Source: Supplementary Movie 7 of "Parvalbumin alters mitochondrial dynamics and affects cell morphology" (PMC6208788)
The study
The authors use MDCK dog kidney epithelial cells to ask whether the level of parvalbumin, a calcium-binding protein of the cytosol, has any effect on mitochondria and cell shape. They compare control cells without detectable parvalbumin, cells made to express it, and expressing cells in which it is knocked down again by shRNA.

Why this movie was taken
It is the control (C-MDCK) example in a set with one movie per cell line. The living cell is transfected with mEOS2, a photoconvertible fluorescent protein targeted to mitochondria. Unconverted mitochondria are green; those in a few small, chosen regions are converted to red with a 405 nm laser. A mitochondrion containing both forms looks yellow-orange, which the authors use as the sign of mixed contents. The paper does not say whether conversion comes before or after the first frame. Single panel, confocal time-lapse, one frame every 10 s for 10 min (clock 0 to 600 s). Scale bar 20 µm.

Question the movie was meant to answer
How do individual mitochondria in a control cell behave over 10 min, in position, shape and exchange of contents with others?

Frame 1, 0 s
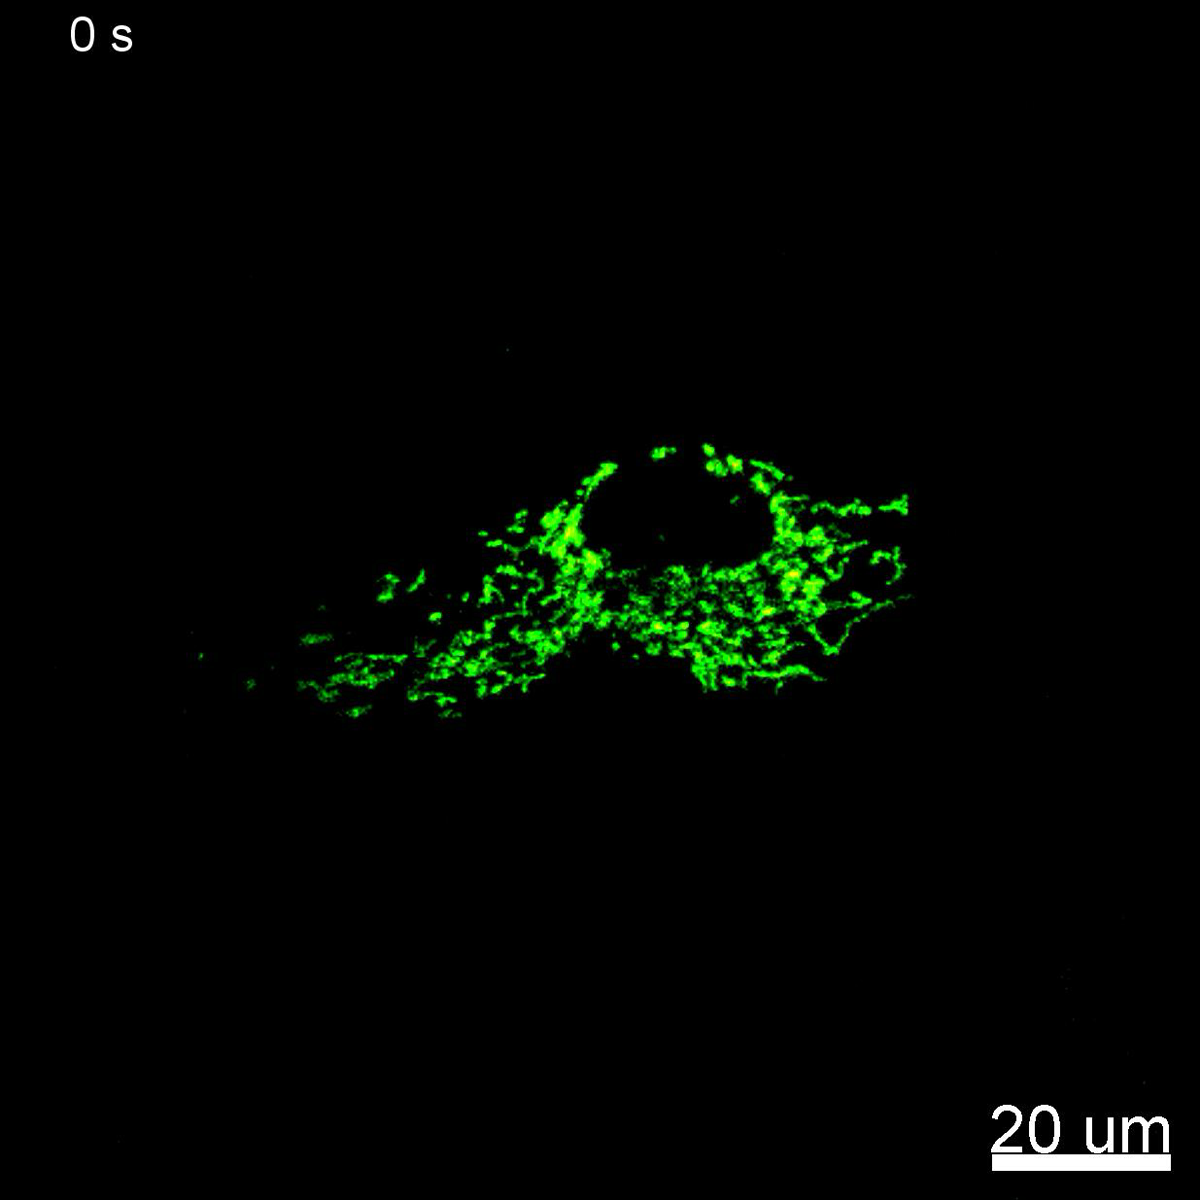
This control MDCK cell keeps its mitochondria as a population of mostly short, separate-looking rods and grains, with few long tubules. They crowd against both ends and one long side of the nucleus, the unlabelled oval about 20 µm long, while only a sparse single row lines the opposite side. From this mass, scattered pieces spread into a tapering extension of the cytoplasm, and thin, bent tubules several micrometres long reach out on the other side. Dense packing and the thin confocal section may hide connections, so separation is least certain beside the nucleus.

In animal cells generally, motors carry mitochondria along microtubules, mitofusins and OPA1 fuse them, and Drp1 divides them. Fusion lets matrix proteins mix; division and tethering limit how far they spread. Converting mEOS2 in a few regions marks those mitochondria, so the experiment can ask whether they move, change shape or share contents with unconverted neighbours, here without detectable parvalbumin to buffer cytosolic calcium.

At this moment almost all the mEOS2 is unconverted, and no region stands out as converted. A few of the brightest clumps show a slight mixed signal, but this is probably spillover or background conversion where signal is strongest, and does not show fusion. Conversion has therefore probably not yet happened. One frame cannot reveal movement.

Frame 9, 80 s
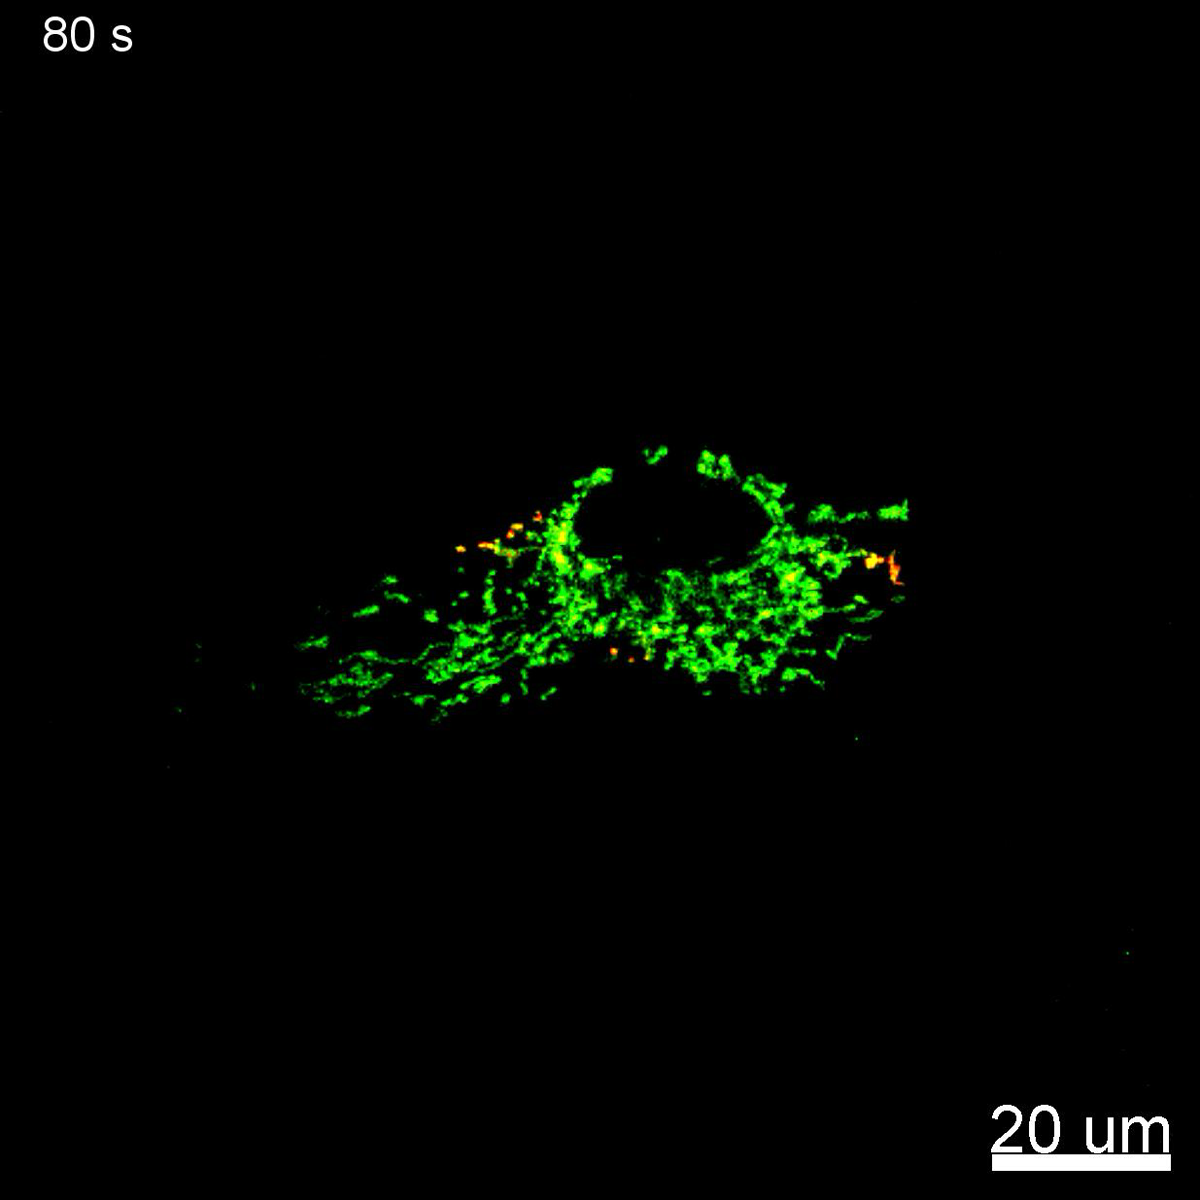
The cell's mitochondria now carry a tag in three places: between 10 and 20 s, mEOS2 was converted in outlying mitochondria at one end of the nucleus, at the concave cell edge and at the opposite periphery, so the first frame preceded conversion. In other cells a photoactivated matrix protein fills a continuous mitochondrion within about 2 s (PMC3981180). The tag at the periphery and concave edge stays put, suggesting separate compartments. Beside the nucleus, however, a thin tubule carries mixed signal beyond its target area and reaches the perinuclear row by 40 s. Two clumps of that row gain and keep converted signal, while the row at the other end of the nucleus does not. Transfer along the tubule is likely, but part of the rise is already there at 20 s and may be stray conversion.

The tagged mitochondria then change shape more than they travel. Beside the nucleus, a curved piece becomes a row of grains by 40 s, and the peripheral hook parts into two pieces by 50 s. Division is likely, though tilting out of the section could mimic it. The long, bent unconverted tubule also breaks at 70-80 s, so laser damage alone need not explain this. Mixed signal was present from the first converted frames, so incomplete conversion explains it as well as fusion does.

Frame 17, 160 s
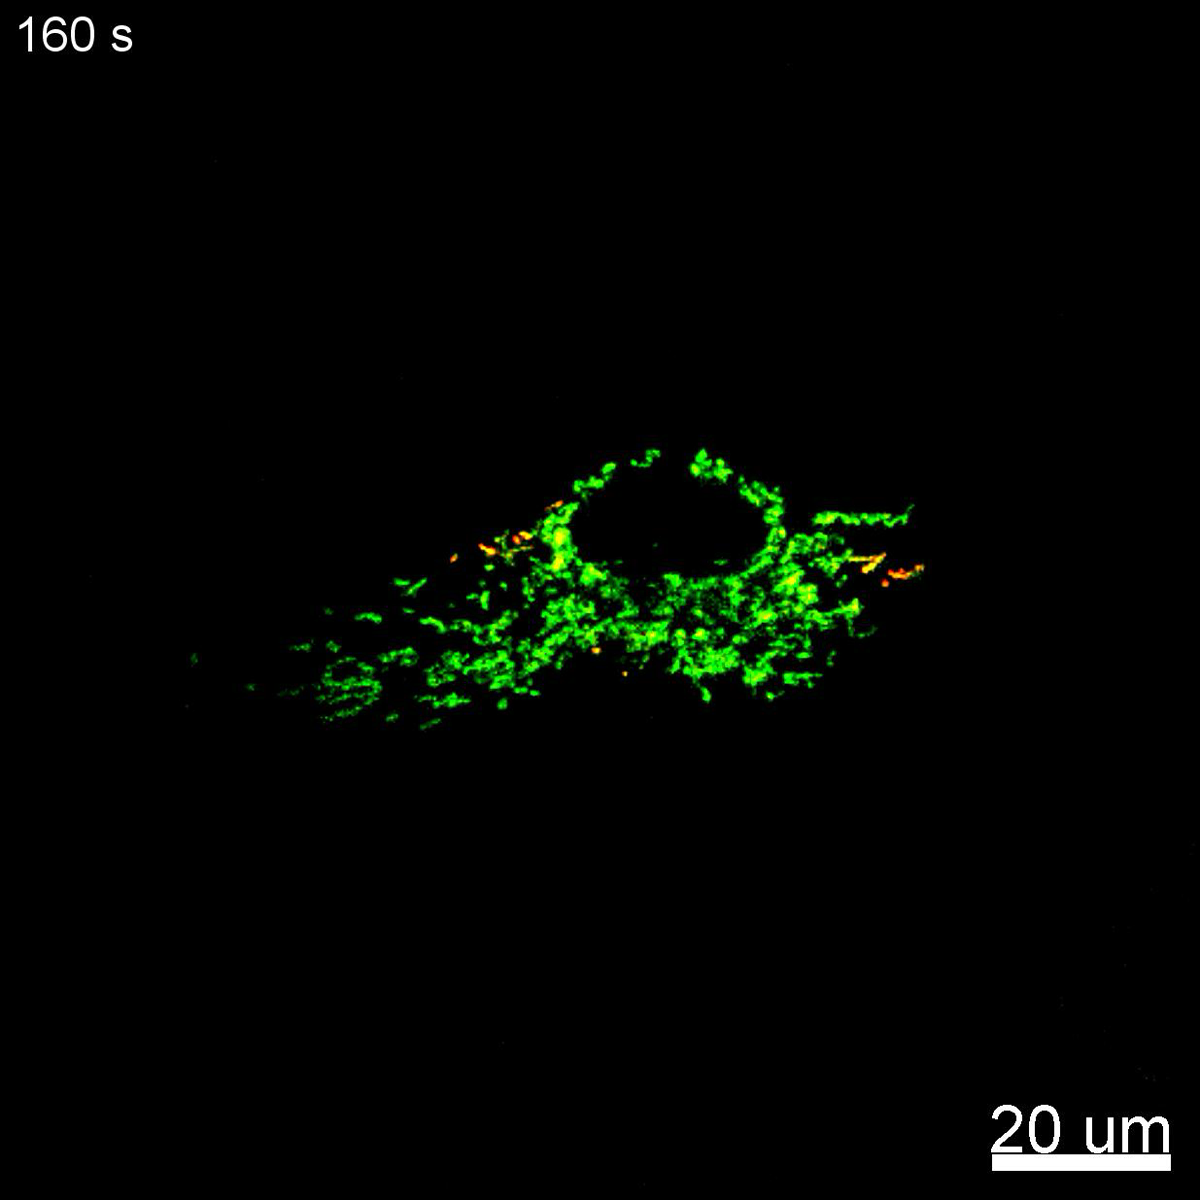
The cell's peripheral tagged mitochondria now give the first sign of passing contents to untagged neighbours, while still moving only about 2 µm. From about 110 s the inner tagged piece lies against an untagged rod. At 150 s the rod itself carries mixed signal along about 2.5 µm, its converted share more than doubling within 10 s, and it keeps this at 160 s. Fusion would do this; exact overlap could look similar but is less likely along the whole rod. The outer piece folds into a compact, forked form by about 120-130 s and touches a faint untagged fragment at 130-140 s. At 150 s that fragment stands apart, now partly tagged, and by 160 s the outer piece reaches out to it. This resembles the brief fusion followed by division known from HeLa cells and fibroblasts (PMC3359327).

At the opposite end, the outermost tagged grain moves back against its neighbours at 90 s and is separate again by 100 s. Both partners were tagged, so no transfer can be read.

The bent untagged tubule, now shorter, falls into pieces from 130 s. A straighter untagged strand nearby closes its gaps from 120 s, by fusion, realignment or return to the optical section.

The perinuclear row keeps the tag it gained, but the mass farther in gains none. The grains at the concave edge have only drifted apart.

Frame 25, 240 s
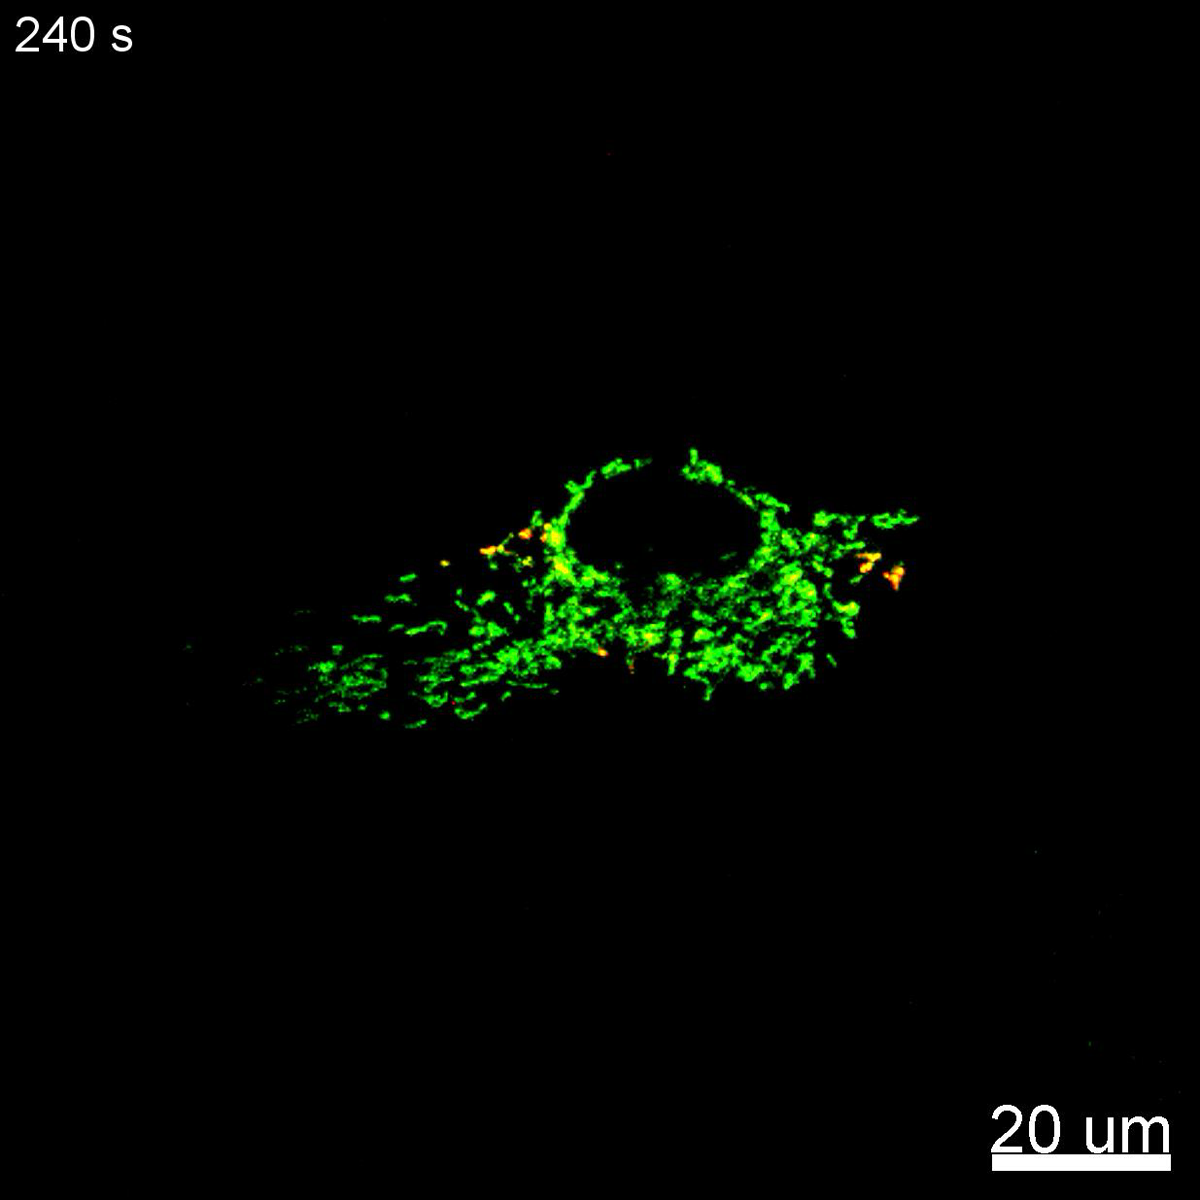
The cell's tagged mitochondria now shorten and gather in place instead of travelling. At the far periphery, the outer tagged mitochondrion, still stretched at 170 s, draws in to a compact, lobed form by 180-200 s and stays so; an outermost fragment stands apart at 180-190 s and is no longer distinct by 200 s. The inner one keeps the mixed rod as one arm of a fork, which parts from the untagged mass by about 190 s and remains mixed, so shared contents explain it better than passing overlap. By 240 s this fork has shortened too. The two tagged mitochondria remain distinct, so proximity alone has not merged them. Release of a motor pull could explain the recoil, as could tilting out of the section.

Beside the nucleus, tagged pieces look linked by fine threads at 170-190 s, then the innermost ones come up against the perinuclear row by 200-240 s. Fusion is possible, but that row already carried some tag, and overlap would look the same. The mass farther in gains no clear tag.

The straight untagged strand reaching toward the periphery shows a gap again by 230-240 s, so its continuity keeps fluctuating. The nucleus also narrows slightly across its short axis, suggesting that a small focus or cell-shape change contributes.

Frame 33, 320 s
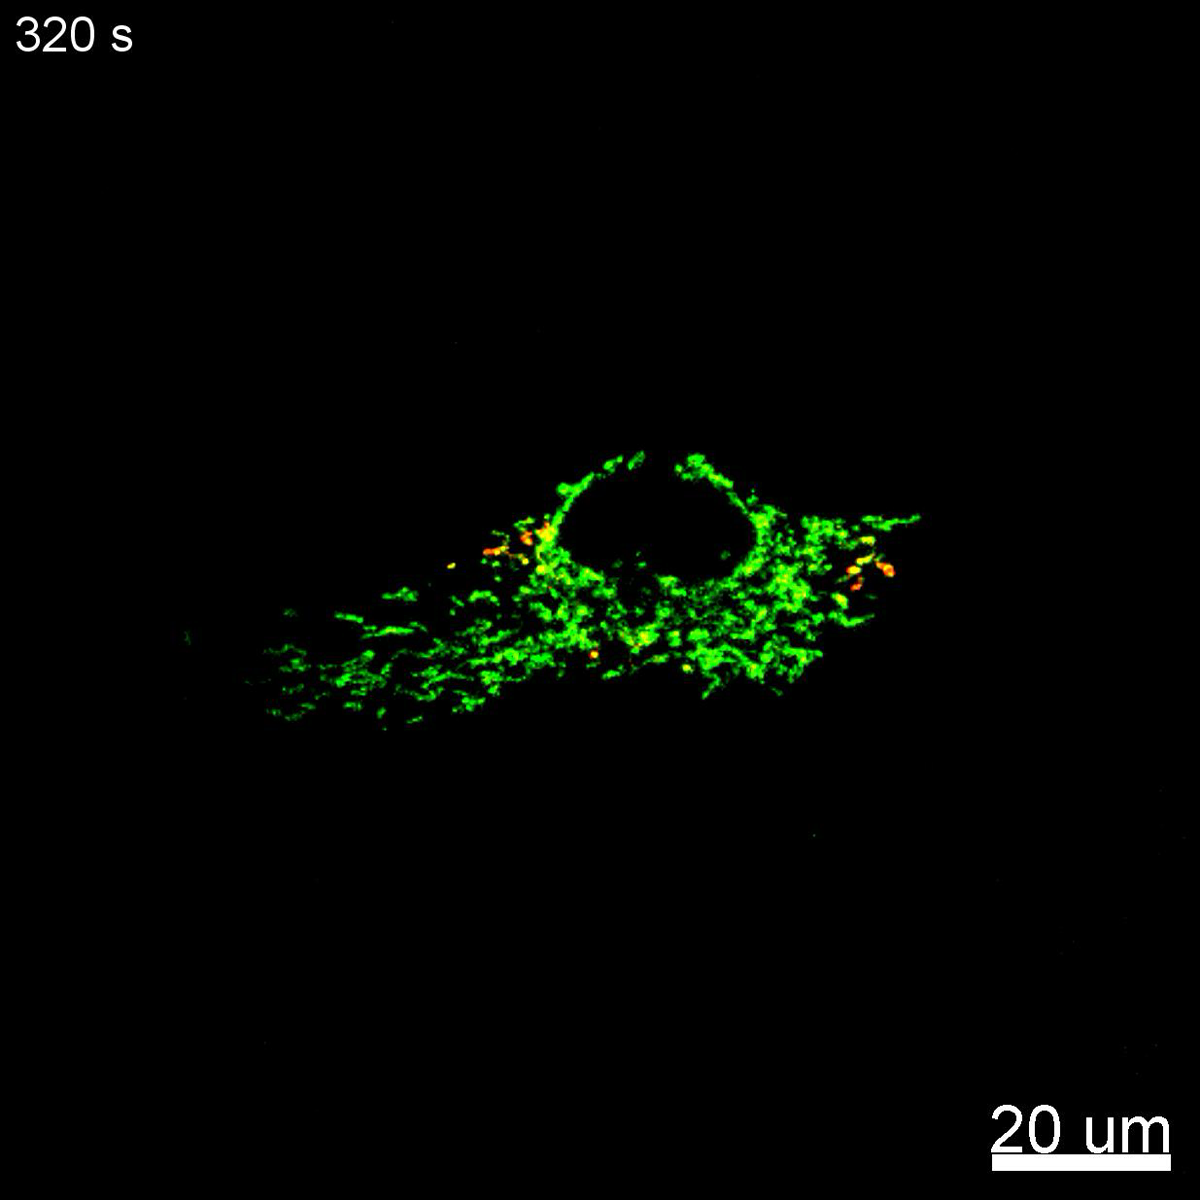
The cell's two peripheral tagged mitochondria now meet and then separate into a different arrangement. They lengthen toward each other and form one apparently continuous, bent strand at 290 s, but a gap has opened by 300 s and at least three pieces are distinguishable by 310-320 s. This resembles the brief fusion followed by division known from other cells, though end-to-end contact would look the same, and both partners already carried converted mEOS2. An untagged neighbour that the inner piece touches from 270 s gains a mixed signal, its converted share roughly doubling by 320 s, so contents may be passing to it; overlap remains possible. At 310-320 s a strongly tagged piece also breaks away from the inner one and turns toward the cell interior.

Beside the nucleus, tagged mitochondria keep rearranging against the perinuclear row without a clear spread of the tag farther into the mass. The outlying grain creeps about 2 µm outward by 290 s, then jumps back about as far within 10 s, as if a pull had been released or reversed. The main grain at the concave edge hardly moves.

In the tapering extension, a few unconverted mitochondria form longer strands by 300-320 s, through fusion, stretching or realignment. A dark gap opens in the mass beside the nucleus while the nucleus keeps its length, so a slightly shifted optical section may contribute.

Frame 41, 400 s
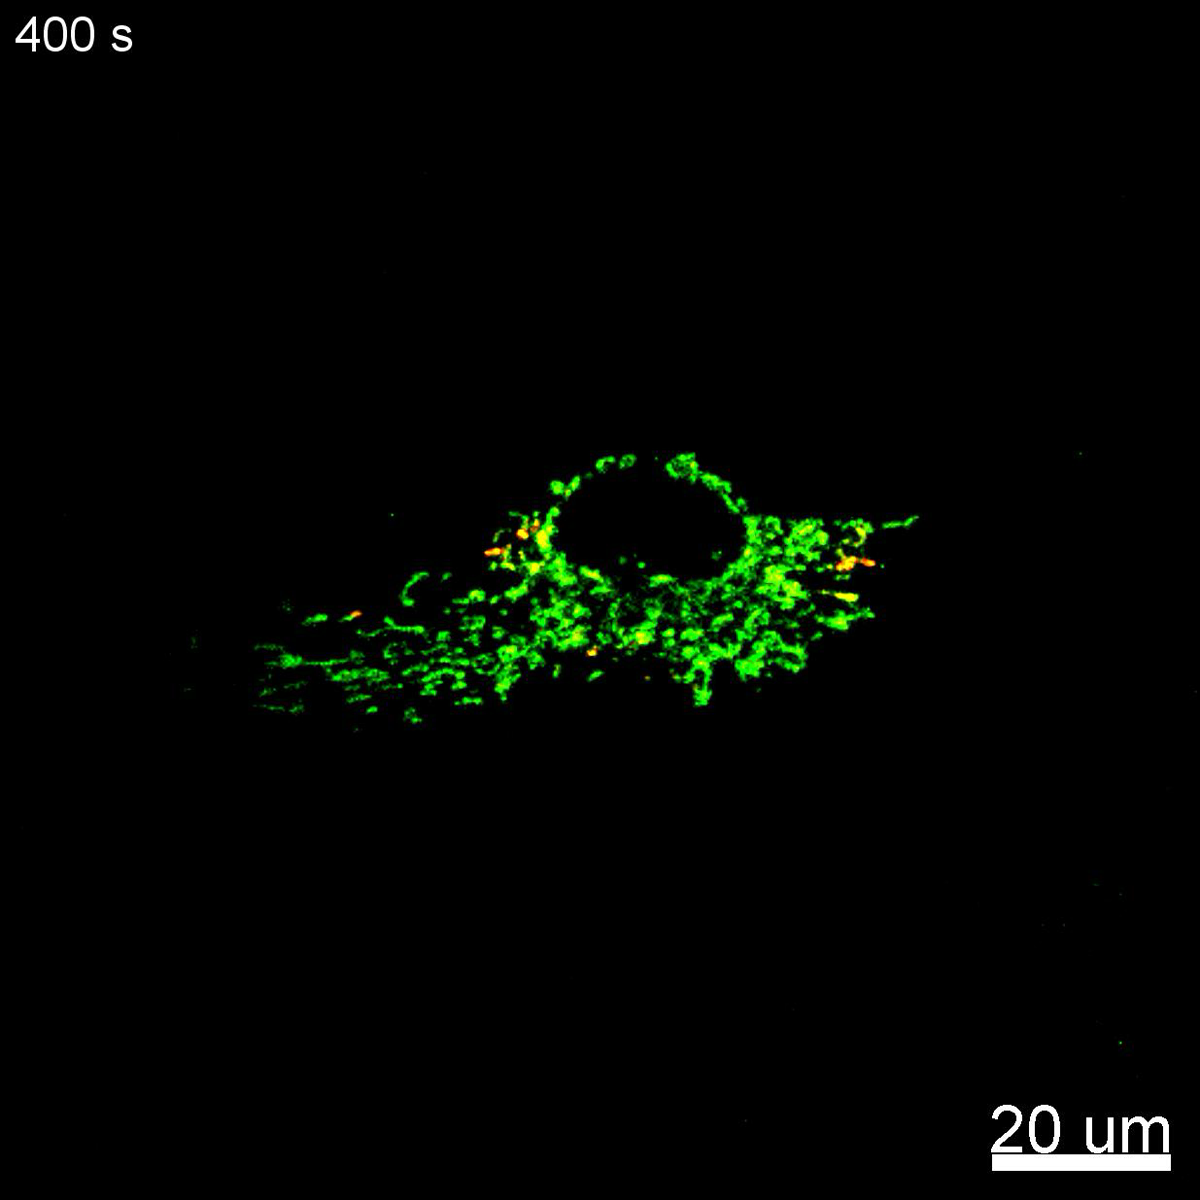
The cell now sends one tagged mitochondrion on a long-range run. The outlying grain, which had shuttled back and forth within a few micrometres of its place beside the nucleus, sets off along the tapering extension at 350 s and covers about 10 µm by 400 s, averaging 0.2 µm/s. That persistence and direction point to motor transport along microtubules, probably by kinesin if their plus ends face outward; neighbouring tagged mitochondria stay behind, so whole-cell drift cannot explain it. At 360 s it lies on an unconverted mitochondrion and looks mixed there, but by 370 s it is separate and still strongly tagged, so this contact exchanged nothing detectable. At 400 s it meets a small untagged mitochondrion end to end, with the tag still sharply confined to its own half.

At the far periphery, the tagged piece that broke away travels inward at about 0.2 µm/s, reaches a bright untagged clump at 330 s, and by 350-360 s one evenly mixed rod lies there. It stays mixed to 400 s after the tagged piece is no longer seen separately, which fits fusion with full mixing better than overlap. The remaining tagged mitochondria regroup into short, outward-pointing strands.

In the extension, some untagged strands are shorter around 340-380 s and longer again by 400 s. The outer part of the straight strand at the periphery is detached again.

